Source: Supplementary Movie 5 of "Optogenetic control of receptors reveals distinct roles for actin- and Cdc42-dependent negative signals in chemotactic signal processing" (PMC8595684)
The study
The authors use a light-activated receptor and a fluorescent Cdc42 activity sensor in human PLB-985 cells (a subline of HL-60), differentiated to resemble neutrophils, to ask how signals pass from receptors to Cdc42, a small GTPase linked to cell-front polarity. They also made a clonal line lacking CDC42 with CRISPR/Cas9.

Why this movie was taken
It is part of the basic description of the knockout line. Differentiated CDC42-knockout cells crawl at random between glass and a layer of agarose, with no light stimulation of the receptor. Imaging is by TIRF, which shows the cell surface next to the glass. Grey level is fluorescence intensity, not Cdc42 activity; the label is probably the membrane-anchored Cdc42 sensor, but the caption does not say. Single panel after a title card; no control cell is mentioned in the caption. A clock in seconds is printed; the last frame reads 177 s. Frame interval not stated. Scale bar 15 µm.

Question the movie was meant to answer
What do the shape and movement of cells lacking Cdc42 look like over time as they migrate randomly?

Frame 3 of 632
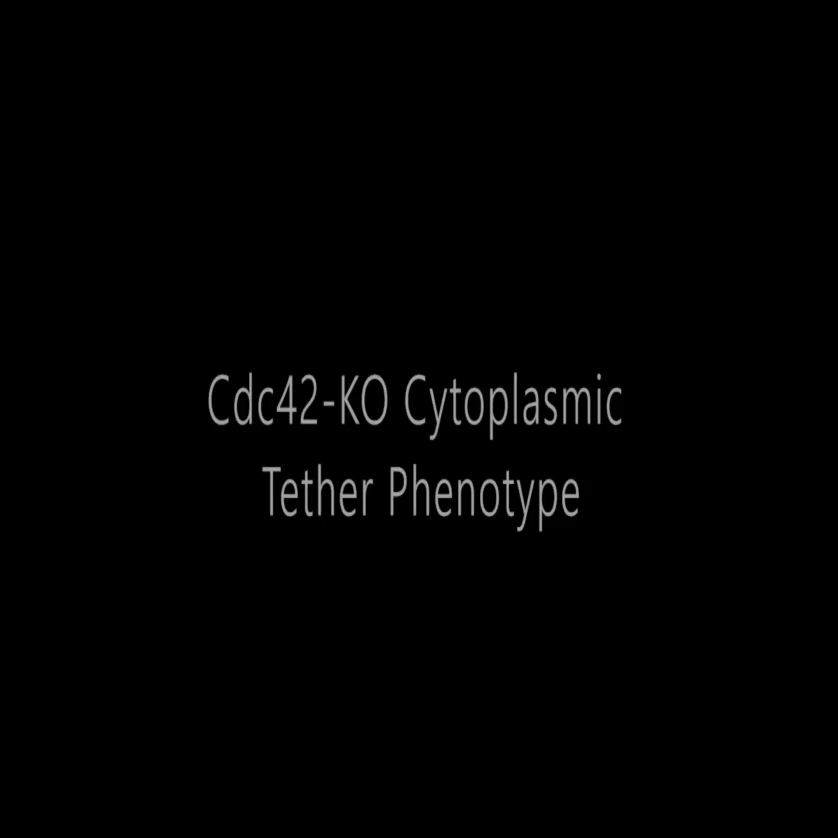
Differentiated PLB-985 cells crawl as neutrophils do: branched actin, driven by Rac and the Arp2/3 complex, pushes out a broad front, while RhoA and myosin II contract the rear and pull it free of the surface. From other work, Cdc42, a small GTPase active toward the leading edge, helps keep one front dominant and steer it, and it also influences where myosin contracts at the back. Front and rear must stay coupled, through mutual inhibition of their signals and through membrane tension, or the cell may split its effort between competing fronts or leave its tail behind.

Here the cells lack CDC42 and move without receptor stimulation, squeezed flat between glass and agarose, so their shape should reflect what their own polarity machinery can do without this GTPase. TIRF will report the membrane close to the glass; in these cells the fluorescence cannot be read as Cdc42 activity.

No cell is visible yet, so their state cannot be judged. The title card names a "cytoplasmic tether phenotype", which leads me to expect thin strands of cytoplasm linking parts of a cell, probably from a rear that fails to retract or from fronts pulling apart. The coming frames must show which, if either, occurs.

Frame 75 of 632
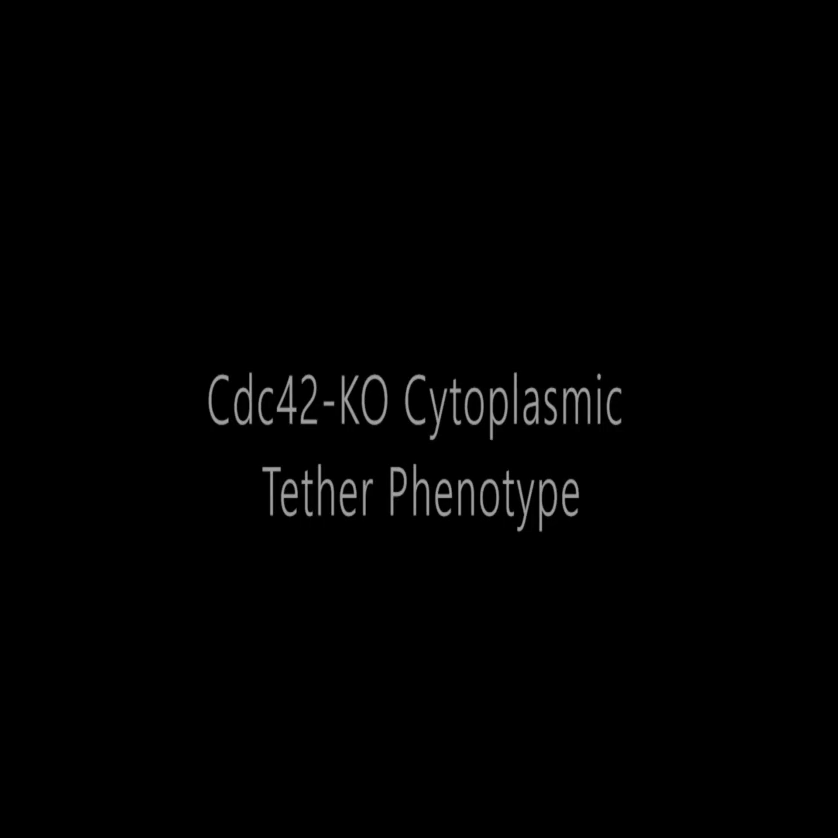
The CDC42-knockout cells have still not come into view: only the title card has been shown, so this interval says nothing about how they polarise, crawl or retract. The tether in the title remains the authors' name for a phenotype, not something this movie has yet shown.

When the cells appear, the two explanations I offered should look different. If the rear fails to let go, probably because myosin contraction there is weak or misplaced, or adhesion is too strong, a single front should advance while a strand thins out behind it toward a stationary tail. If fronts compete, two spread regions should each push outward, with the cytoplasm between them drawn into a strand. Without a control cell alongside, either pattern would describe these cells but could not by itself prove that losing Cdc42 caused it.

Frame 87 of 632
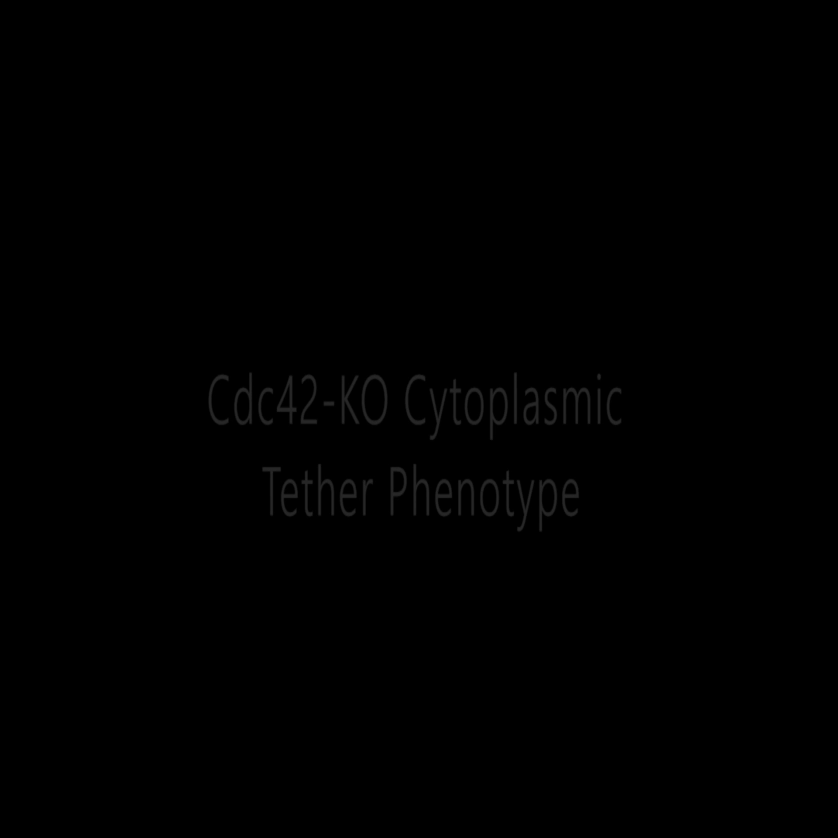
The CDC42-knockout cells are still out of view: the title card is only fading, so nothing can be said yet about how they polarise, crawl or retract. Both explanations for the tether, a rear that does not let go and fronts that pull apart, stand exactly where they did, and even the existence of a tether rests on the authors' title alone.

When the cells appear, one caution applies to reading any strand. TIRF lights only membrane within roughly a hundred or two hundred nanometres of the glass, so a thin bridge could look dim or broken because it has lifted off the surface rather than because it has snapped. The better test of a living connection will be whether the two parts still affect each other's movement, for example one recoiling when the other advances or lets go.

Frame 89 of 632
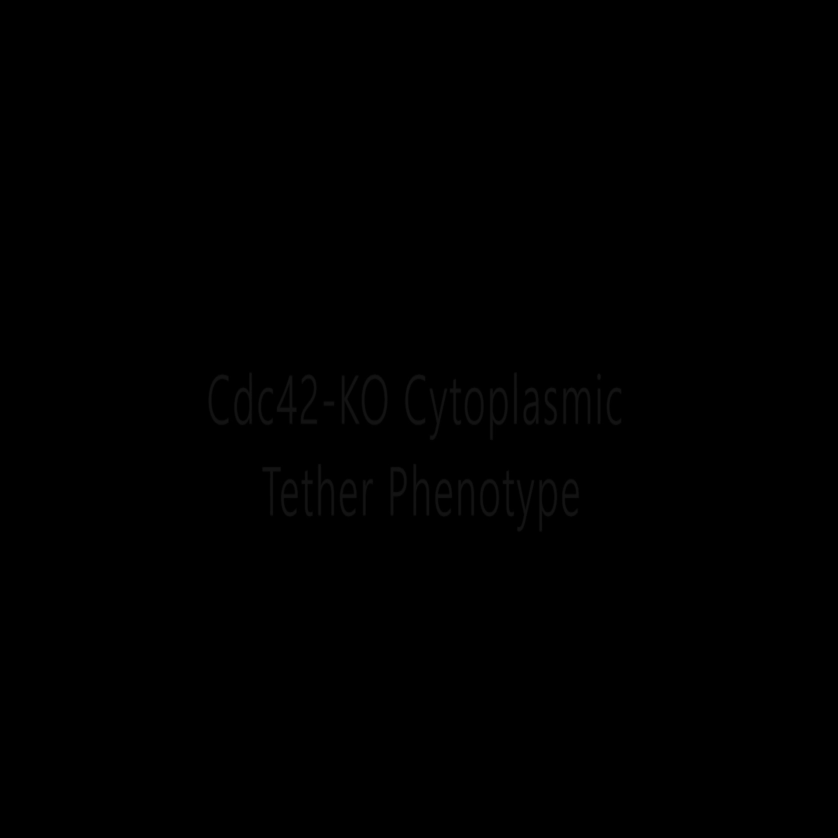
The CDC42-knockout cells have still not appeared, with only the last trace of the fading title card on view, so this interval adds nothing about how they polarise, crawl or retract, and neither explanation for the tether gains or loses ground.

When the cells do appear, their first visible shapes will need care: a cell already drawn out into a strand could have got there by either route, because a still shape does not record which end moved. Only the following frames, showing whether one end stays put while the other advances or both push outward, can separate a rear that holds on from fronts that compete.

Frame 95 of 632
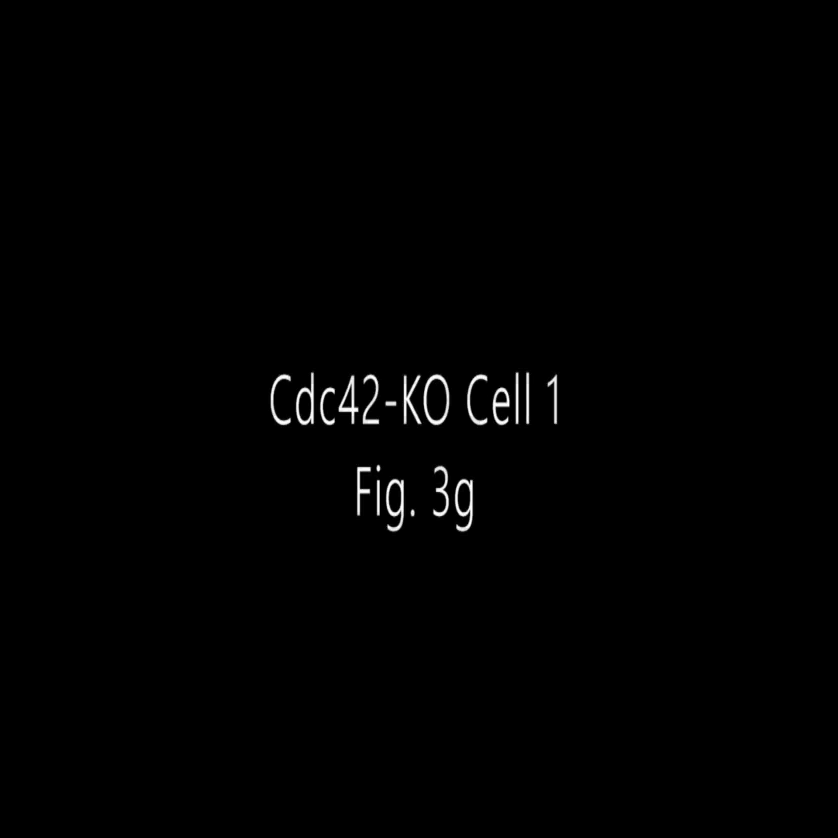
No CDC42-knockout cell has appeared yet, so how these cells polarise, crawl or retract is still unknown. A second card announces "Cdc42-KO Cell 1", the cell in the paper's Fig. 3g, which tells us that what follows is one chosen cell and, from the numbering, probably the first of several.

That changes how much the coming behaviour can support. A cell picked to illustrate the tether can show how a strand forms, lasts or resolves in that cell, but not how often knockout cells make one, and wild-type neutrophil-like cells may sometimes trail a tail too. If further cells follow, it will be worth asking whether they reach the same shape by the same route, a rear that holds on or fronts that pull apart, since losing Cdc42 could plausibly favour either.

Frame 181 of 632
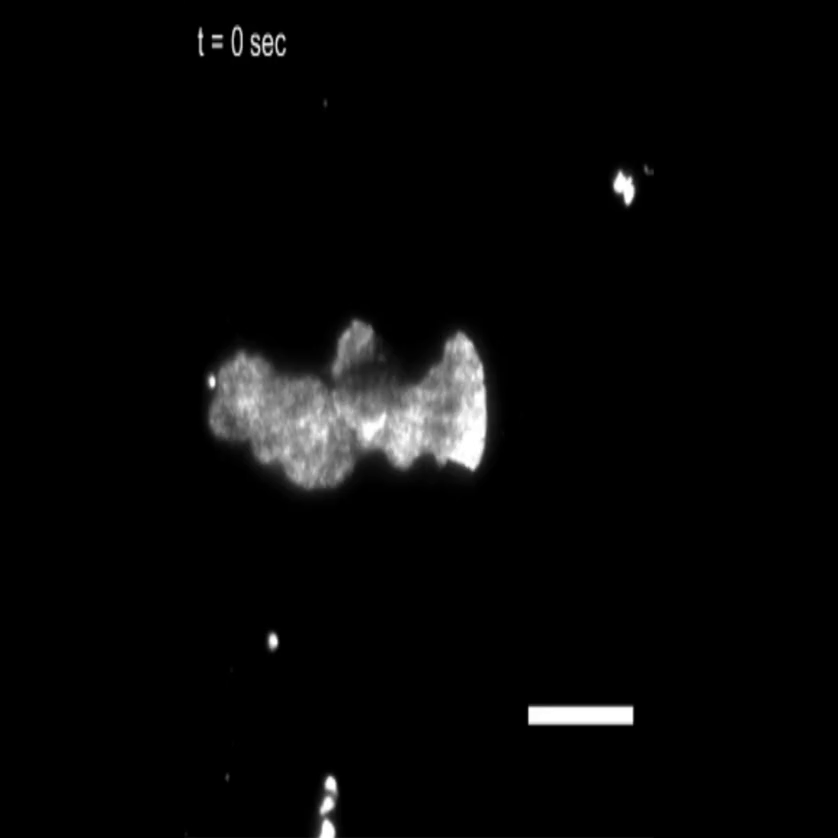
The CDC42-knockout cell is already stretched out when it first appears, about 39 µm long and lobed, which is long for a neutrophil-like cell. One end flares into a broad, smooth edge shaped like a leading lamella, probably pushed by Rac and Arp2/3-driven actin. The opposite end is a wide, rounded lobe rather than a narrow tail, and a smaller lobe projects sideways from the middle. Several spread regions would suit fronts that compete, but the far lobe could equally be an unretracted cell body, and at 0 s neither end has been seen to move.

No thin tether has formed; a modest waist near the middle is a candidate site. The dim patch beside it probably marks membrane raised off the glass. A second cell pressed against the first cannot be excluded. The brighter flared end may reflect closer contact or more membrane label, not Cdc42 activity.

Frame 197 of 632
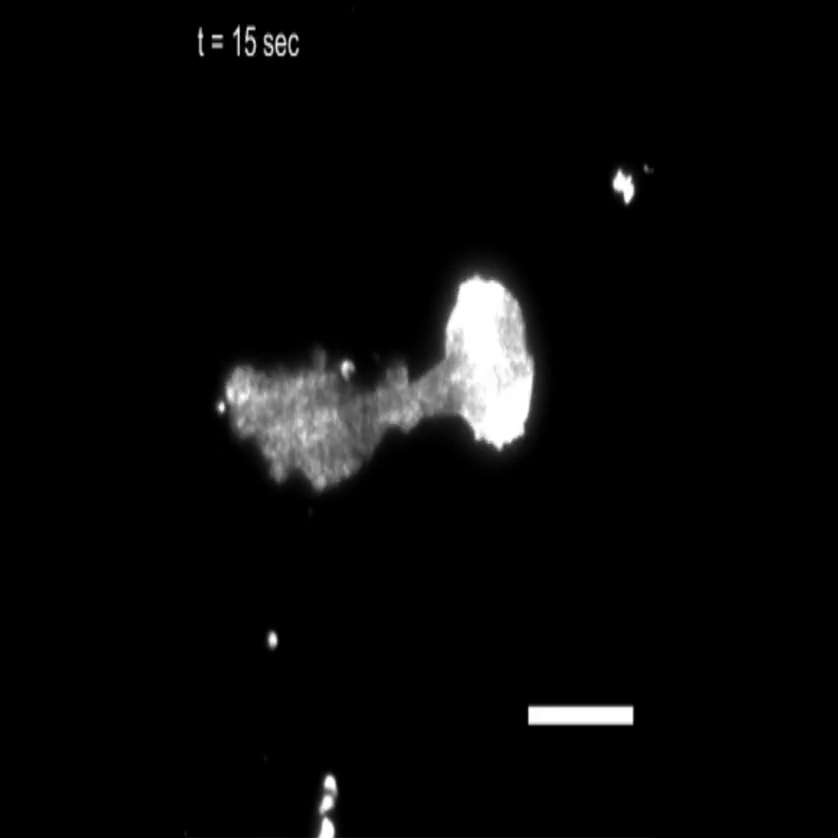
The CDC42-knockout cell is advancing at one end faster than its rear follows, and the cytoplasm between is being drawn into a neck. The front moves about 6 to 7 µm in 15 s while the far lobe creeps only 2 to 3 µm after it, so the cell lengthens to roughly 43 µm and the neck narrows to about 4 µm. The far lobe never pushes outward, which favours a rear that fails to keep up, probably through weak or misplaced myosin contraction or persistent adhesion, over opposed fronts.

The sideways lobe dims by 6 s and shrinks to a stub by 12 s, so it retracts, possibly after lifting off the glass or losing out to the dominant front. The front also widens and swings to one side, showing that vigorous protrusion does not require Cdc42. It brightens to saturation, perhaps from closer contact or gathered membrane; the slight fading of the rear is shared by particles outside the cell, so it says nothing about the rear. The dark seam between lobe and middle has largely filled, making one continuous cell more likely, though not certain.

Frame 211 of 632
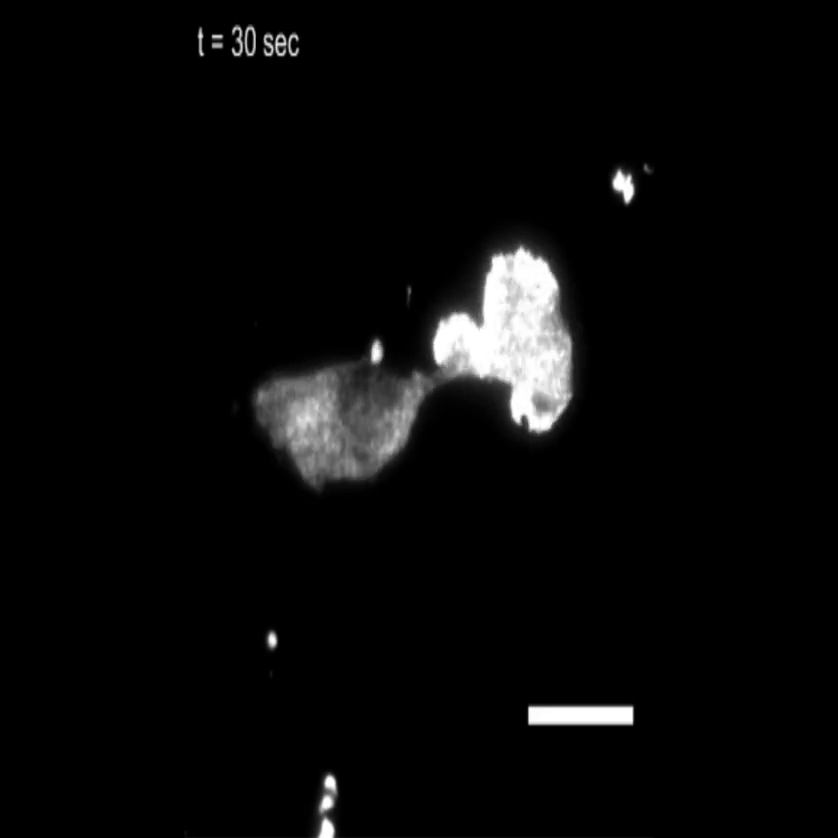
The CDC42-knockout cell now has a true tether: the neck shrinks from about 4 µm to under 2 µm and still joins front to rear. The front advances roughly 5 to 6 µm and the rear edge about 4 µm, faster than before, so the whole cell lengthens by only a micron or two. Stretching alone therefore explains the thinning poorly; cytoplasm probably drains from the neck into both ends, or myosin squeezes it, though its edges may also have lifted off the glass. My earlier picture of a lagging rear needs softening: the rear is following, probably through its own contraction, pull from the front, or both.

The front is also dividing its effort. A shoulder beside the neck at 18 s becomes a distinct backward-pointing lobe by 24 s, then hardly grows, while one end of the front pushes on and the other draws back and dims locally, perhaps losing contact. Protrusion thus remains strong but poorly focused, which brings competing fronts back into play, although the rear body still shows no opposing protrusion.

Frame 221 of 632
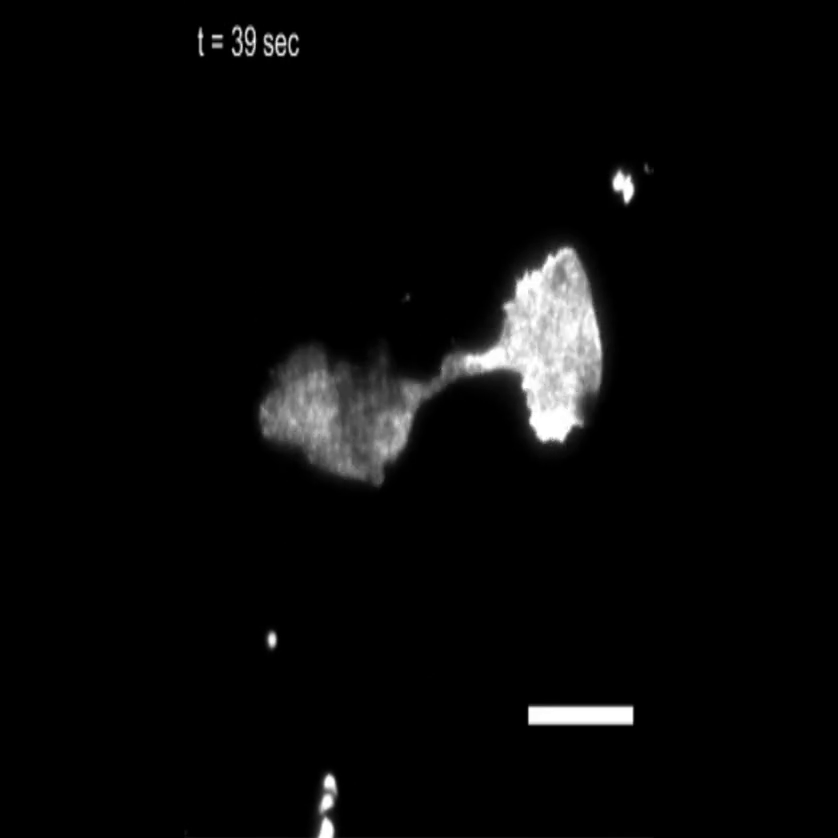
The CDC42-knockout cell settles its front back into one broad fan, so competition there is resolved without Cdc42. The backward-pointing lobe shrinks by 36 s and by 39 s is only part of the tether, while the leading edge becomes smooth and convex; the jagged margin behind it probably marks membrane peeling off adhesions.

Coupling to the rear weakens again. The front advances about 4 µm in 9 s and the rear edge only about 1 µm, stretching the cell to roughly 49 µm. The tether now spans about 12 µm, yet its narrowest part stays near 1.5 µm, so lobe collapse and stretching lengthen it, perhaps with cytoplasm or membrane fed in from the ends.

The rear body is not merely passive: it spreads a faint lobe sideways while its opposite margin withdraws. This could be weak protrusion or membrane newly reaching the glass, and it does not oppose the front directly. A lagging rear still fits best, with some misplaced activity.

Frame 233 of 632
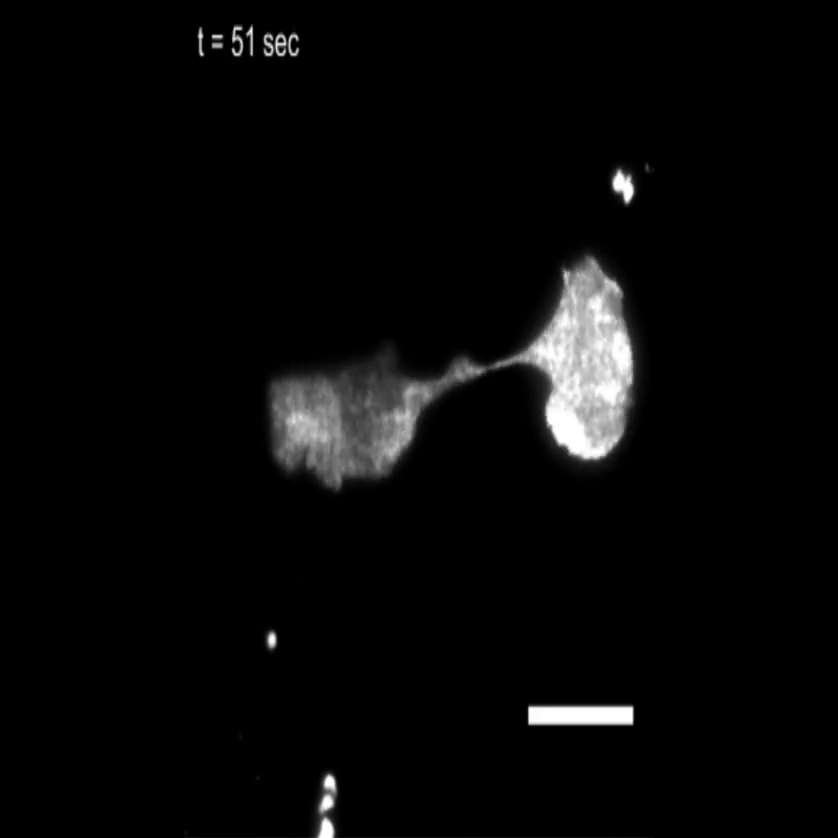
The CDC42-knockout cell keeps pulling its front away from a rear that barely follows, and the tether thins to less than 1 µm without breaking. The front advances about 4 µm in 12 s and the rear edge only 1 to 2 µm, stretching the cell to roughly 52 µm. Thinning is concentrated between the front and a small swelling that hardly moves along the tether. That swelling is probably held by adhesion or is a pocket of trapped cytoplasm, while membrane and cytoplasm ahead of it drain into the front.

The front also turns. A notch in one flank persists to 45 s, then fills by 48 s with a smooth, convex edge, consistent with quick actin-driven protrusion or membrane regaining the glass. The opposite tip dims and draws back, so protrusion shifts sideways within one front.

The rear's faint side lobe withdraws while its opposite margin spreads slightly, reversing the earlier change. This suggests unstable, poorly directed activity there rather than a second front.

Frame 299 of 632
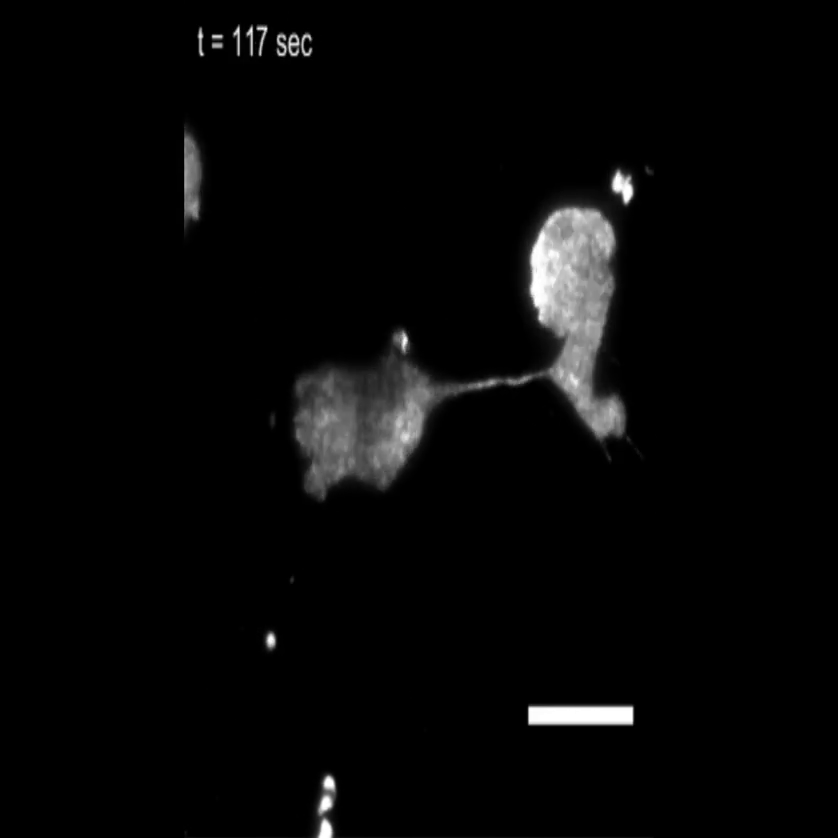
The CDC42-knockout cell now splits its front into two opposed lobes, and one takes the lead. After a ragged phase at 63–72 s, with protrusion scattered around the margin, the front smooths. By 96 s it extends both ways across the tether axis, and by 108 s a waist separates the lobes. One then advances about 4 to 5 µm in 9 s, while its rival, which had reached the edge of the view, draws back by at least 6 µm, leaving thin trails that are probably retraction fibres still stuck to the glass. Membrane tension or limited shared actin regulators could let one lobe suppress the other without Cdc42.

That fast retraction argues against my earlier suggestion of generally weak contraction: misplaced myosin or persistent rear adhesion fits better. The rear body creeps only about 3–4 µm in 66 s. The tether's swelling merges into the rear body's taper, leaving a longer, uniformly thin strand, about 15 µm long and less than 1 µm wide, that survives the turn. Its slight waviness at 117 s suggests low tension, so the front may no longer pull the rear strongly.

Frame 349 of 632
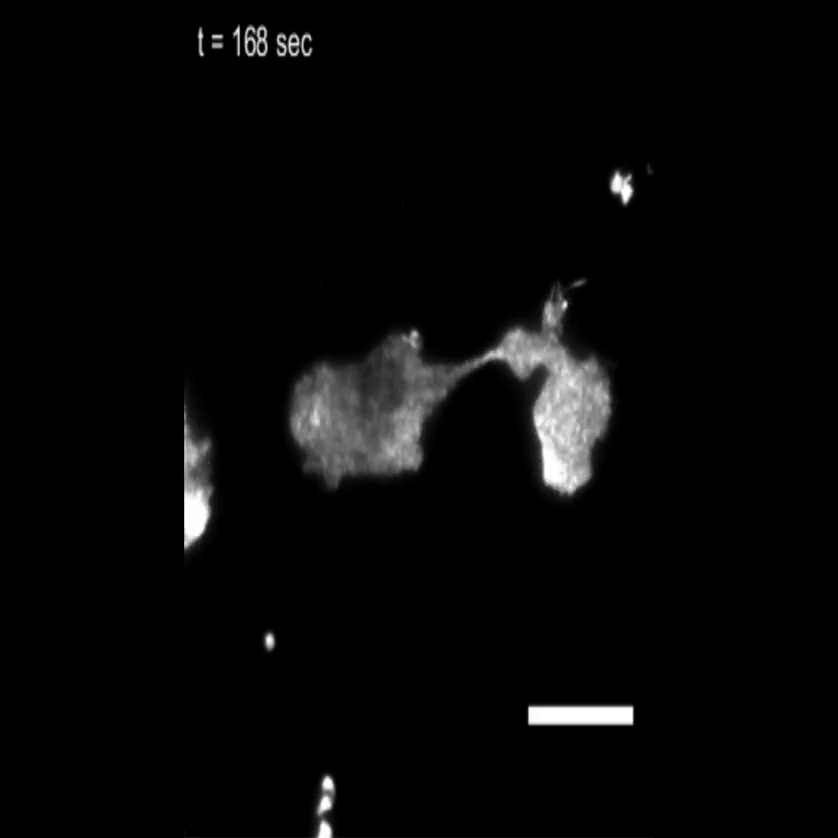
The CDC42-knockout cell reverses its front: the lobe that was leading collapses and the losing one takes over. The leader advances a further 4 to 5 µm by 126 s, stalls and turns ragged by 135 s, then retracts roughly 11 µm by 168 s, leaving a shrivelled remnant with probable retraction fibres. As it stalls, the rival's stub buds at 132–135 s and its far edge advances about 8 µm to become the new front. This exchange fits protrusions sharing limited actin regulators, membrane or cytoplasm, with dominance that is strong but unstable.

The tether straightens by 126 s, then its thin part shortens from about 15 to 6 µm without visibly breaking. A new lobe swells at its front junction and the rear body's taper broadens, so cytoplasm probably refills both ends. The rear's far margin stays nearly still, supporting persistent anchorage or misplaced contraction there, while repeated switching of the front now contributes clearly to the poor progress.

